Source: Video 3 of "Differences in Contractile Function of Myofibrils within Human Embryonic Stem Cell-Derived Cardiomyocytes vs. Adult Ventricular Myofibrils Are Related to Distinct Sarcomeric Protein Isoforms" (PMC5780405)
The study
The authors measure force in single heart muscle cells grown from human embryonic stem cells, and in small bundles of myofibrils from adult human donor ventricles, using the same micromechanical set-up, and compare their contractile function and sarcomeric proteins.

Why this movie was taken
It shows an example force measurement on one stem-cell-derived cardiomyocyte, cultured for weeks on laminin-coated glass, with its membranes removed by Triton X-100 so that the bath sets the calcium level. The cell is mounted lengthwise between the tips of a stiff needle (left) and a force probe (right), at 15 °C. A micropipette bathes it in relaxing (very low calcium) or calcium-activating solution and can switch between them in about 10 ms. The protocol also includes imposed length changes (release and restretch); which of these fall within this file is not stated. Bright field, no stain or fluorescent marker; myofibrils appear as darker traces along the cell. Single panel, printed scale bar about 10 µm. Frame interval and clock are not given.

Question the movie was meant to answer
How do the cell and the sarcomeres along its myofibrils behave when the surrounding calcium is changed?

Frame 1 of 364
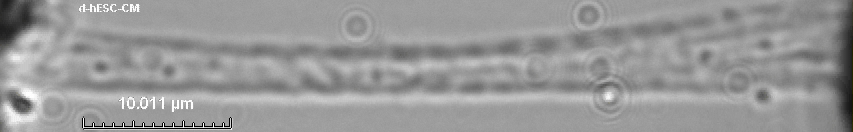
This is a single stem-cell-derived cardiomyocyte reduced to its contractile machinery: Triton has removed the membranes, so there are no action potentials, calcium channels or working sarcoplasmic reticulum, and the bath alone sets calcium at the myofilaments. Its myofibrils are chains of sarcomeres in series, so the force probe feels the force transmitted along them. In striated muscle generally, low calcium lets troponin and tropomyosin hold most myosin-binding sites on actin blocked; calcium binding to troponin C frees them, and ATP-driven cross-bridges pull the thin filaments inward. Switching solution in about 10 ms therefore tests how fast these sarcomeres turn on and off, without the delays of calcium release and reuptake.

The cell is probably relaxed now, though one frame cannot prove it. It spans roughly 50 µm between the tools, slender and extended. Myofibrils run mainly along its two margins, around a paler, granular core, and splay toward the force probe. The upper one bows gently and is broken into regular darker segments, consistent with sarcomeric banding; elsewhere the banding is hard to follow, perhaps because these cells' myofibrils are sparse and imperfectly aligned. If calcium arrives, sarcomeres should shorten or the bowed myofibrils straighten, as far as the fixed ends allow.

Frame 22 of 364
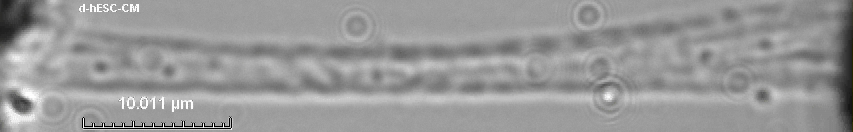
The cell holds still: through frame 22 its myofibrils keep the same length, the upper one keeps its gentle bow and evenly spaced dark segments, and neither attachment gives way. The sarcomeres are therefore in a mechanical steady state, with no net shortening, lengthening or visible spontaneous oscillation.

This strengthens the reading that the cell is relaxed, with troponin and tropomyosin keeping most cross-bridges off actin, since the onset of activation would be expected to pull some sarcomeres shorter or tighten the bowed myofibril. It is not proof: a cell held at fixed length can also look still while bearing steady force, and the force record is not shown. Stillness also suggests that whatever passive tension exists, probably carried by titin and the remaining cytoskeleton, is balanced along the cell. The interval gives a baseline against which a calcium response can be judged.

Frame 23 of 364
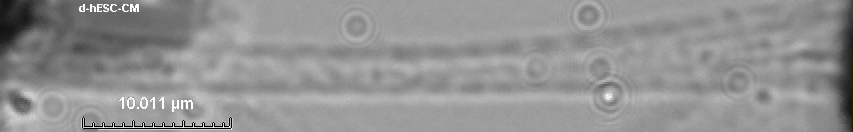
The cell is being released: the experimenter has begun driving its needle-side end inward, toward the force probe. The frame holds two moments at once. The taut cell is still there, with its straight lower margin, bowed upper myofibril and probe-side splay, and over its needle-side end lies the dark needle tip, already displaced, with a faint trace of the cell sloping away beneath it. The granules and banding lost at that end are therefore hidden by this double image, and say nothing about sarcomere disruption.

This is an imposed length change, not a contraction. The cell was still until this frame, and sarcomeres shortening by cross-bridge cycling would have drawn the cell in from both attachments instead of carrying the needle with it.

Releasing a relaxed preparation should unload titin and the remaining cytoskeleton, so passive force falls as the ends come together; releasing an active one would also unload its cross-bridges. The calcium state cannot be read here, but nothing before the release suggested activation. Whether the slack cell then takes up its own slack is the useful test.

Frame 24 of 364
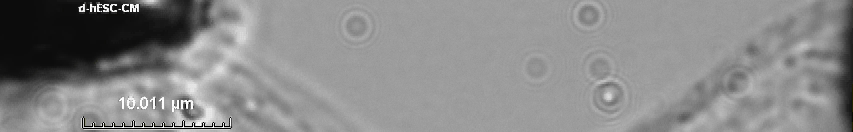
The cell has gone slack: its two ends now slope out of view, as if the whole cell has buckled into a loop between the tools. The needle-side attachment has moved roughly 11 µm toward the force probe, about a fifth of the distance between the tools, so this is an imposed release rather than sarcomere-driven shortening.

Once the ends come closer than the cell's slack length, titin and the remaining cytoskeleton no longer pull on the probe, so force should fall to about zero and give a baseline. Buckling fits relaxed sarcomeres, but active ones would also need time to take up this much slack, so calcium state stays open. Both visible ends remain attached; the middle is out of view, so its continuity is inferred. If cross-bridges are active, the loop should gradually straighten.

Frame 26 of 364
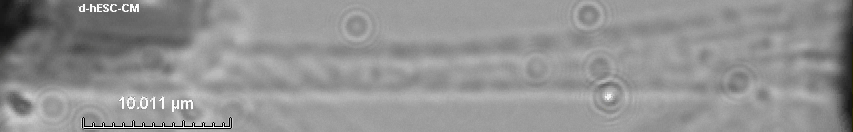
The cell is pulled taut again by an imposed restretch. Within one frame the needle-side end moves back outward, whereas contracting sarcomeres would have straightened the loop with the ends still close together. The faint outline of the slack cell and needle left in this frame probably means it blends images from before and after the move.

While slack, the loop barely changed shape, so the sarcomeres took up little visible slack. That fits relaxation, but the interval may have been too short to exclude weak or slow activation.

The myofibrils now run unbroken between the tools, confirming the continuity I had inferred. The upper one's bow and dark segments return, so release and restretch caused no obvious damage or slippage. In relaxed muscle, stretching past slack length reloads titin, and force peaks then settles as its domains and the cytoskeleton relax; in active muscle, a rapid restretch also detaches cross-bridges, which then rebuild force. The image cannot tell which is happening here.

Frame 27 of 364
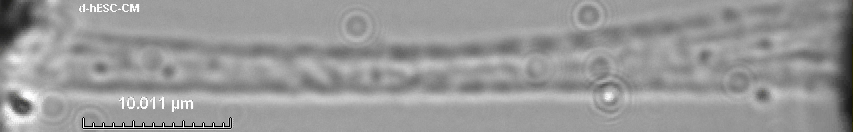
The cell is back at its held length and stays there: the faint image of the slack cell and needle has gone, which supports the view that the last frame blended two moments, so the clearing at the needle-side end is not a biological change. Both margins now run clearly to that attachment, with the granules between them visible again. The upper myofibril keeps the same bow and dark segments as in the previous frame.

The release and restretch therefore look reversible at this resolution: the sarcomere chains and their attachments took up the load without visible slippage, tearing or lasting elongation. Any settling of passive force, probably through titin and the remaining cytoskeleton, would be largely invisible because the ends are held. There is still no sarcomere shortening or straightening of the bow, so relaxation remains the likelier state, though steady or slowly rebuilding active force cannot be excluded without the force trace.

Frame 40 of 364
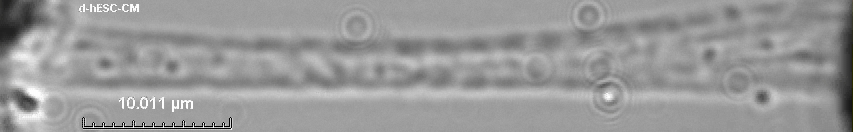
The cell has begun to shift, the first movement since the restretch, and it starts abruptly. It stays still until frame 31. In frame 32 its middle is pushed about 0.15 µm to one side and springs back, as a switch of solution streams would do. From frame 33 the needle-side attachment and most granules move 0.25–0.35 µm toward the force probe, fastest at first, while the middle swings about 0.4 µm the opposite way from that first push and the upper myofibril's bow begins to flatten.

The material closest to the probe hardly moves, so the myofibrils between are shortening there: in the upper one, the dark segments nearest the probe have closed up by about 2%, whereas those through its middle keep their spacing.

This is what early activation would do if the switch brought calcium: probe-side sarcomeres pull on a slightly yielding needle-side attachment. The sideways swing could still owe something to the new flow, or the needle could have drifted, so activation is probable rather than proven. Continued approach of both ends, with segment spacing still falling, would favour contraction.

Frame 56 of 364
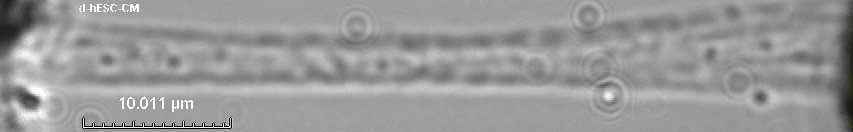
The cell's movement now looks like contraction: material at both ends is moving inward. The needle-side attachment creeps another 0.2 µm or so toward the force probe, while the dark granule beside the probe, almost still before, moves back by roughly 0.1 µm. Uniform drift would carry both the same way.

The shortening is uneven along the chain. In the upper myofibril the dark segments of the probe-side third have closed up by about 5% since rest, those through the middle have nearly kept their spacing, and the stretch nearest the needle has lengthened by about 2%. Stronger or better-placed sarcomeres near the probe are therefore probably shortening at the expense of weaker ones near the needle, as sarcomeres in series can when the ends are held. The same myofibril's bow flattens clearly.

The gradual pace does not give a rate, as the frame interval is unknown. Much of the cell still shifts sideways, curving the once-straight lower margin, so solution flow may contribute to that part; flow alone would not bring neighbouring dark segments together.

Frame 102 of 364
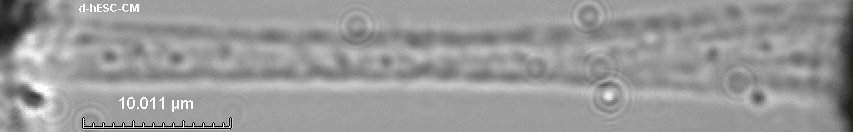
The cell keeps contracting slowly, and its sarcomeres are sharing the work unequally. The needle-side attachment moves a further 0.2 µm toward the probe, while the dark granule beside the probe moves back by about 0.15 µm. The creep is steady and slower per frame than before, without a sudden step.

The upper myofibril shows where the length goes. Its dark segments in the probe-side third close up by another 0.4 µm, to about 9% shorter than at rest; those through the middle keep their spacing and are carried along, moving further than the needle-side attachment itself; and the segments nearest the needle are drawn out to about 4% longer. Attachment creep under constant load would not produce this pattern, so cross-bridges are very probably cycling, with probe-side sarcomeres pulling out weaker or less active ones in series with them.

The middle of the cell also moves sideways and the upper myofibril's bow flattens further, as rising tension would cause, although flow could still push the middle. The slowing would fit active force approaching a plateau, with calcium probably bound to troponin and cross-bridges cycling against nearly fixed ends.

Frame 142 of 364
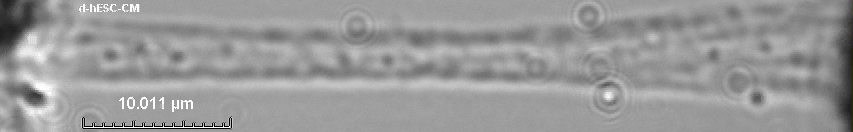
The cell's contraction is slowing, as expected if active force is approaching a plateau, but it has not stopped. The needle-side attachment and the granules along the middle creep about 0.1–0.2 µm further toward the probe, and the dark granule beside the probe moves back by less than 0.1 µm. There is no step or reversal.

Inside the upper myofibril the redistribution continues at roughly half its previous pace: the probe-side third closes up by another 0.2 µm, to nearly 11% shorter than at rest, and the needle-side segments stay stretched by 4–5%. If calcium is bound to troponin, cross-bridges are probably still cycling and using ATP, with the pull of the stronger probe-side sarcomeres now nearly balanced by the held ends and by passive tension, probably in titin, in the stretched ones.

The near-stillness would then mean sustained tension rather than rest: the cell has not returned to its earlier position, so there is no sign of relaxation. Recoil of the attachment and re-spacing of the segments after a switch to low calcium would be the better test.

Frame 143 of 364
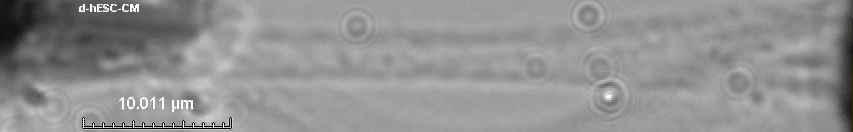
The experimenter has released the cell again: its needle-side attachment jumps roughly 11 µm toward the force probe within one frame, much like the first release. Sarcomeres that had been creeping by tenths of a micrometre could not do this. The frame apparently blends moments before and after the move, since the taut myofibrils remain as a faint ghost beside the displaced needle end, with the slack cell just visible as an arc beneath them; the fading of the myofibrils and granules is therefore not loss of structure.

Removing so much length should drop force to near zero, whether cross-bridges or titin carried it. In active muscle generally, an abrupt release carries attached cross-bridges beyond their force-bearing range; they detach, and the sarcomeres then shorten almost unloaded until the slack is gone.

This tests the activation I inferred from the slow creep. The slack cell barely changed shape after the first release, so a loop that now straightens while the needle stays in would strongly favour calcium-activated sarcomeres. This frame cannot yet show which happens.

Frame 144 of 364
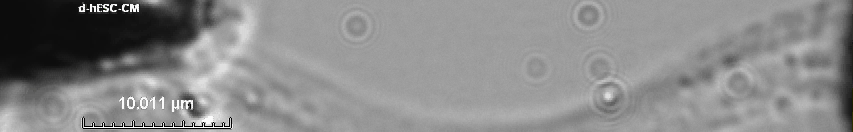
The slack cell is taking up its own slack, the strongest sign so far of active sarcomeres. The needle stays where it was put, yet the bottom of the loop rises by about 0.4–0.5 µm compared with the faint slack outline in the previous frame. After the first release the slack cell kept its shape from frame to frame.

The loop is also much shallower than that first one. Then, the middle hung out of view; now the upper margin can be followed as an almost continuous arc from needle to probe. That arc is only a few micrometres longer than the gap, although the needle end came in about 11 µm, so the cell has already shortened along much of its length.

Titin and the cytoskeleton would recoil quickly to slack length in a relaxed cell too, but that should have been just as true the first time. The difference fits calcium-activated cross-bridges sliding filaments almost unloaded, far faster than the earlier creep against held ends. A change in the plane of buckling could mimic part of it. Both attachments hold, and dark segments remain clear near the probe.

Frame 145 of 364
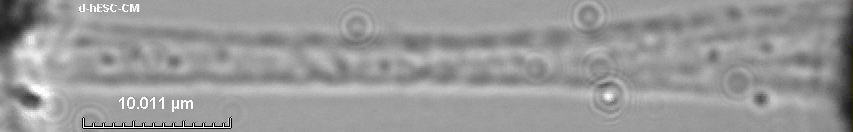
The experimenter has restretched the cell, returning its needle-side end about 11 µm outward within one frame. This is the standard release-restretch manoeuvre: the cell shortens unloaded, then is pulled back to its original length so that force must redevelop [PMC11747208]. The quick pull strips off most cross-bridges that attached during shortening, leaving force low; it then rises as myosin heads reattach and cycle, at a rate set by cross-bridge turnover rather than calcium arrival.

The cell has lost part of its contracted shape, as a fall in force would cause. Compared with just before the release, the probe-side segments of the upper myofibril are about 0.3 µm longer in total, the stretched needle-side ones have eased back, and the bow and the curve of the lower margin have partly returned, all by roughly a third or less of the change since rest. The first restretch, in a cell that looked relaxed, left the segments where they had been, so the difference again favours activation.

The sarcomere chains tolerate the pull: myofibrils run continuously between the tools, banding persists, and neither attachment has visibly torn. If calcium is still bound to troponin, the lost shortening should now be regained.

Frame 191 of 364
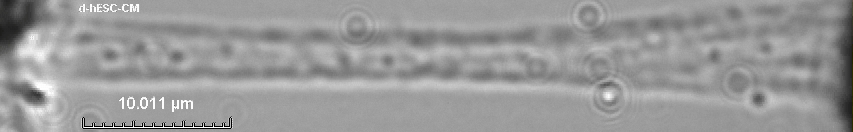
The cell is pulling inward again, as expected if cross-bridges are rebuilding force after the restretch. The needle-side attachment creeps roughly 0.3 µm toward the probe, the nearest granules follow, and the dark granule beside the probe moves back by about 0.15 µm. Most of this happens by about frame 168, then it slows.

The same sarcomeres do the shortening as before. The probe-side third of the upper myofibril closes up by 0.3 µm, back to nearly 11% shorter than at rest, while the needle-side segments are drawn out again to about 4% longer and the middle keeps its spacing. The strong and weak stretches therefore keep their places through the release, which points to a lasting property of those sarcomeres or their attachments rather than chance.

Passive stress relaxation in titin and the cytoskeleton would lower tension and should not bring the segments together, so this favours calcium-activated myosin heads reattaching and cycling. The lower margin, partly straightened by the restretch, curves fully again; because the curve eased with the stretch and returned with the shortening, it probably follows tension, so I give flow less weight than before. Recoil in low calcium remains the test.

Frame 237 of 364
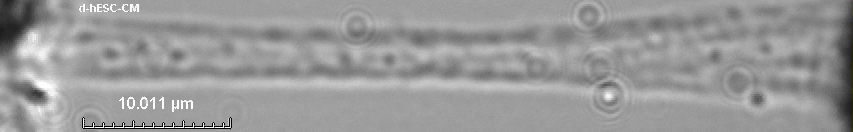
The cell holds a near-plateau: its inward creep continues, but only by about 0.1 µm at the needle-side attachment over the whole interval. The granules along the middle follow by a similar or smaller amount, and the dark granule beside the probe moves back by about 0.05 µm. The creep is gradual, without a step or reversal, and the lower margin keeps the curve it regained after the restretch.

This repeats the fast-then-slow course seen before the second release, which fits cross-bridges having largely rebuilt force, with attachment and detachment now nearly balanced against held ends. Such a state still consumes ATP despite its stillness. Neither end has recoiled, so there is no sign that calcium has been withdrawn.

The slow creep is partly internal. The probe-side segments of the upper myofibril close up by a further 0.15 µm, to about 12% shorter than at rest, slightly beyond where they stood before the release, and the needle-side segments are stretched to about 5%. No sarcomere group gives way suddenly; the stronger end gains gradually on the weaker one. Yielding attachments may add to this, and the switch back to low calcium is still the missing test.

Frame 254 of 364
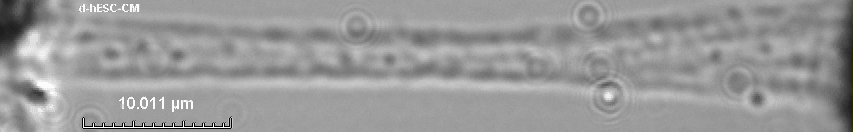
The cell holds its plateau with the same very slow inward creep: over these 17 frames the needle-side attachment and mid-cell segments advance only about 0.04–0.05 µm toward the probe, and the dark granule beside the probe moves back by less than that. Per frame this is no slower than in the previous interval, so the creep has become steady rather than stopped. The lower margin keeps the curve it regained after the restretch.

If calcium is still bound to troponin, as I infer, cross-bridge attachment and detachment are nearly balanced, and force is probably almost steady while myosin keeps splitting ATP. The small persistent drift fits stronger probe-side sarcomeres still shortening slowly against stretched ones near the needle, the probe-side third of the upper myofibril now being 12–13% shorter than at rest; slow yielding of the attachments would look similar.

Nothing recoils toward the pre-contraction positions, so there is no sign of relaxation yet, and the return to low calcium remains the missing test.

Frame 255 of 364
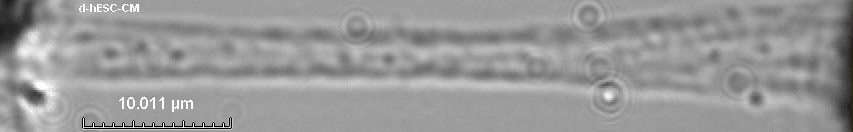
The plateau breaks: after its slow inward creep, the needle-side attachment steps roughly 0.15 µm away from the probe within one frame, the first outward movement without an imposed restretch. Granules and myofibril segments along the cell shift the same way by less than 0.1 µm.

Outward recoil at this end is what falling tension would produce if low calcium had arrived, letting calcium leave troponin C and cross-bridges detach. But the other end does not match: the dark granule beside the probe also shifts about 0.1 µm toward the needle, whereas full relaxation should let it return toward the probe. A push from switching solution streams would carry the whole cell one way, and explains this abrupt step better; a one-frame jolt also came just before the contraction began. This is therefore probably the switch itself, seen before the sarcomeres respond.

The lower margin keeps its curve and the upper myofibril's segments keep their contracted spacing, so relaxation is only a candidate. Continued recoil with the probe-side segments opening out would support it.

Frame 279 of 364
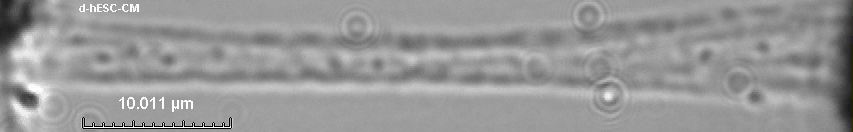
The cell is now very probably relaxing, in two stages, as expected if low calcium has arrived and calcium is leaving troponin C. Until about frame 267 recoil is slow: the needle-side attachment eases outward, but the upper myofibril keeps its flattened bow and its probe-side third keeps almost the same total length, 12% short, although within it the part nearest the probe lengthens slightly while its neighbours shorten further. Then it gives: by this frame that probe-side third lengthens by about 0.7 µm, undoing more than half of its shortening, and material through the middle swings 0.6–0.8 µm toward the needle.

As the probe-side segments open, the stretched needle-side ones begin to shorten back, the lower margin starts to straighten and the upper bow deepens. Unequal displacement rules out simple needle drift. The sideways shift stays put for about a dozen frames after the jolt and reverses only when the sarcomeres give, so it follows tension more than flow.

In cardiac myofibrils generally, force first falls slowly while cross-bridges detach with sarcomeres nearly isometric, then quickly once a few weaker sarcomeres lengthen [PMC7932984]. The sequence here matches. The dark granule beside the probe has not yet returned.

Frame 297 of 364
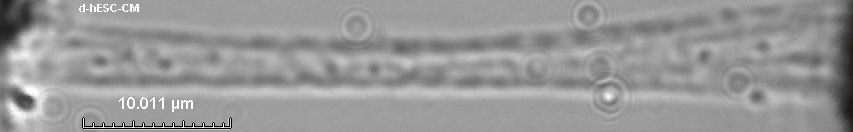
The cell is finishing its relaxation, and the piece missing last time has appeared: its two ends now move apart. The needle-side attachment recoils another 0.2–0.3 µm outward, mostly by about frame 288, then only creeps. The dark granule beside the probe moves about 0.1–0.2 µm back toward the probe. Needle drift or a push from solution flow would struggle to produce opposite movements at the two ends, so falling tension along the cell is the better explanation.

Granules through the middle follow the needle side by about 0.2–0.3 µm and settle sideways, against their shift during the contraction. The upper myofibril's probe-side segments lengthen by another 0.3 µm, leaving them only about 2% shorter than at rest, and the needle-side segments shorten back to within about 2–3% of theirs. The strong stretch is giving back the length it took from the weak one.

The decelerating course fits few cross-bridges remaining attached after calcium has left troponin C, with titin and the cytoskeleton probably re-establishing passive balance. The dark segments are all still there in order, so activation and relaxation left no visible disruption.

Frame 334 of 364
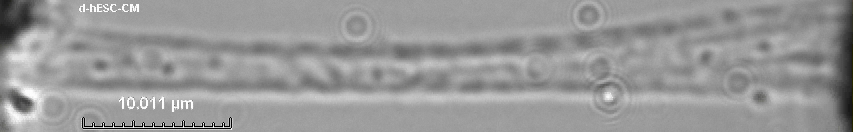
The cell is completing its relaxation, and its internal length is evening out as its two ends still separate. The needle-side attachment creeps roughly 0.1–0.2 µm outward, while the dark granule beside the probe moves about 0.2 µm the other way, its clearest return yet. Granules through the middle now reverse, drifting 0.1–0.2 µm toward the probe, mostly by about frame 322.

The probe-side segments of the upper myofibril no longer lengthen; they hold at about 2% shorter than at rest. The segments nearest the needle, stretched during the contraction, shorten slowly from about 2.5% to 1.6% over rest, so the new length lies mainly between them and the needle itself, where the attachment region had been compressed.

With few cross-bridges probably left, titin and the cytoskeleton would pull overextended regions short and let shortened ones lengthen until passive tension balances along the chain. The middle also moves sideways by about 0.3 µm, deepening the upper myofibril's bow as tension falls, although residual flow or needle drift could contribute. The dark segments persist, without a new contraction.

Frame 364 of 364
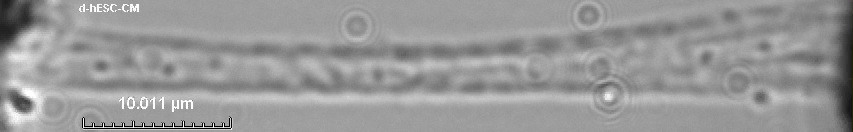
The cell has settled into a new steady state, very probably relaxed. Its attachments, the granules through the middle and the dark granule beside the probe all hold position to within about 0.1 µm, and the upper myofibril keeps its deepened bow and dark segments. The slow evening-out of internal length has almost stopped, as expected once passive tension, probably carried by titin and the cytoskeleton, balances along the chain.

This stillness differs from the earlier plateau, which ended in recoil with the two ends moving apart. That recoil supports the inference that the plateau was force sustained by cycling cross-bridges, whereas now few are probably attached, with troponin and tropomyosin again blocking actin. The needle end's recoil since then totals roughly 0.9 µm, nearly all of its earlier inward creep. The upper myofibril's segments are back close to their resting spacing too, with the probe-side third still about 2% short and the needle side about 1–1.5% long, a small memory of the contraction.

Calcium switching and force remain inferred from these movements, since neither is shown.

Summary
Triton has opened this cardiomyocyte's membranes, so bath calcium controls its sarcomeres directly. In low calcium, troponin and tropomyosin block most myosin binding. Calcium lifts that block, and cycling cross-bridges pull along sarcomeres in series.

- Frames 1–31: the cell looks relaxed. An imposed release buckles it at frames 23–24, and a restretch at frame 26 restores it without visible damage. The slack loop does not shorten.
- Frames 32–142: after a one-frame jolt, probably the solution switch, it very probably activates. The ends creep inward, fast then slow, while the upper myofibril straightens.
- Frames 143–145: a second release leaves a shallower loop that flattens with the needle still, as active sarcomeres would make it. A restretch then reverses up to about a third of the contracted shape.
- Frames 145–254: the shortening is regained and nearly plateaus, consistent with cross-bridges rebuilding force. A very slow creep persists.
- Frames 255–334: a second jolt, then recoil: slow until about frame 267, then fast, then an internal evening-out.
- Frame 364: the cell is still and nearly back to its frame 1 shape.

Only frame numbers are available, so I cannot give rates. The roughly 11 µm needle moves are imposed, not contraction.

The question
At cell level, the behaviour fits one reversible calcium activation. Between frames 27 and 254 the marked ends approach by about 1.4 µm, roughly 3% of the span, and the upper myofibril's bow falls from about 1.5 to 0.9 µm. By frame 364 the bow, lower margin and granules are almost back. The flattening slack loop is the best evidence for activation, and opposite end movements in frames 279–334 for relaxation.

At sarcomere level, the dark segments of the upper myofibril give a partial answer, if they mark sarcomeres, as their spacing of about 2–2.5 µm suggests. By frame 254 a probe-side stretch of about 10 µm has shortened by 12–13%, the middle 12 µm has kept its spacing, and the 12 µm nearest the needle has lengthened by about 5%. By frame 364 these are within about 2% of rest. So, with the ends held, activation mostly redistributes length between sarcomeres. Elsewhere in the cell, banding is too faint for this. The solution switches are not marked and force is not shown, so calcium timing and force are inferred.

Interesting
1. Sarcomeres trade length. Probe-side segments shorten while needle-side ones are stretched, and the same stretches do so again after the restretch. Stronger sarcomeres may pull out weaker ones, or calcium-activated force may differ along the cell. In skeletal myofibrils, sarcomere lengths also become less uniform on activation, in a repeatable pattern [PMC10808998]. Confidence is high for the pattern in this one myofibril and moderate for the cause. Labelled Z-discs tracked alongside force would test it.

2. The margins move together. The upper myofibril straightens while the lower, initially straight margin curves toward it, and both reverse. Lateral links, perhaps desmin or other cytoskeleton surviving Triton, may let a stronger upper bundle drag the lower one. Flow is less likely, because the sideways shift outlasts the second jolt by about a dozen frames and reverses only when the sarcomeres give. Confidence is moderate. Changing flow direction, blocking myosin during the solution switch, or disrupting desmin would test it.

3. Relaxation has stages. For about a dozen frames the probe-side third keeps its total length, then it yields by about 0.7 µm within another dozen, and the stretched needle side shortens back afterwards. In cardiac myofibrils generally, slow isometric cross-bridge detachment is followed by the sudden give of a few weaker sarcomeres [PMC7932984]. Here the segments that give are those that had shortened most, which that account does not by itself explain. Confidence is high for the sequence and moderate for the mechanism. Repeating it with timestamps, force and Z-disc tracking would test it.

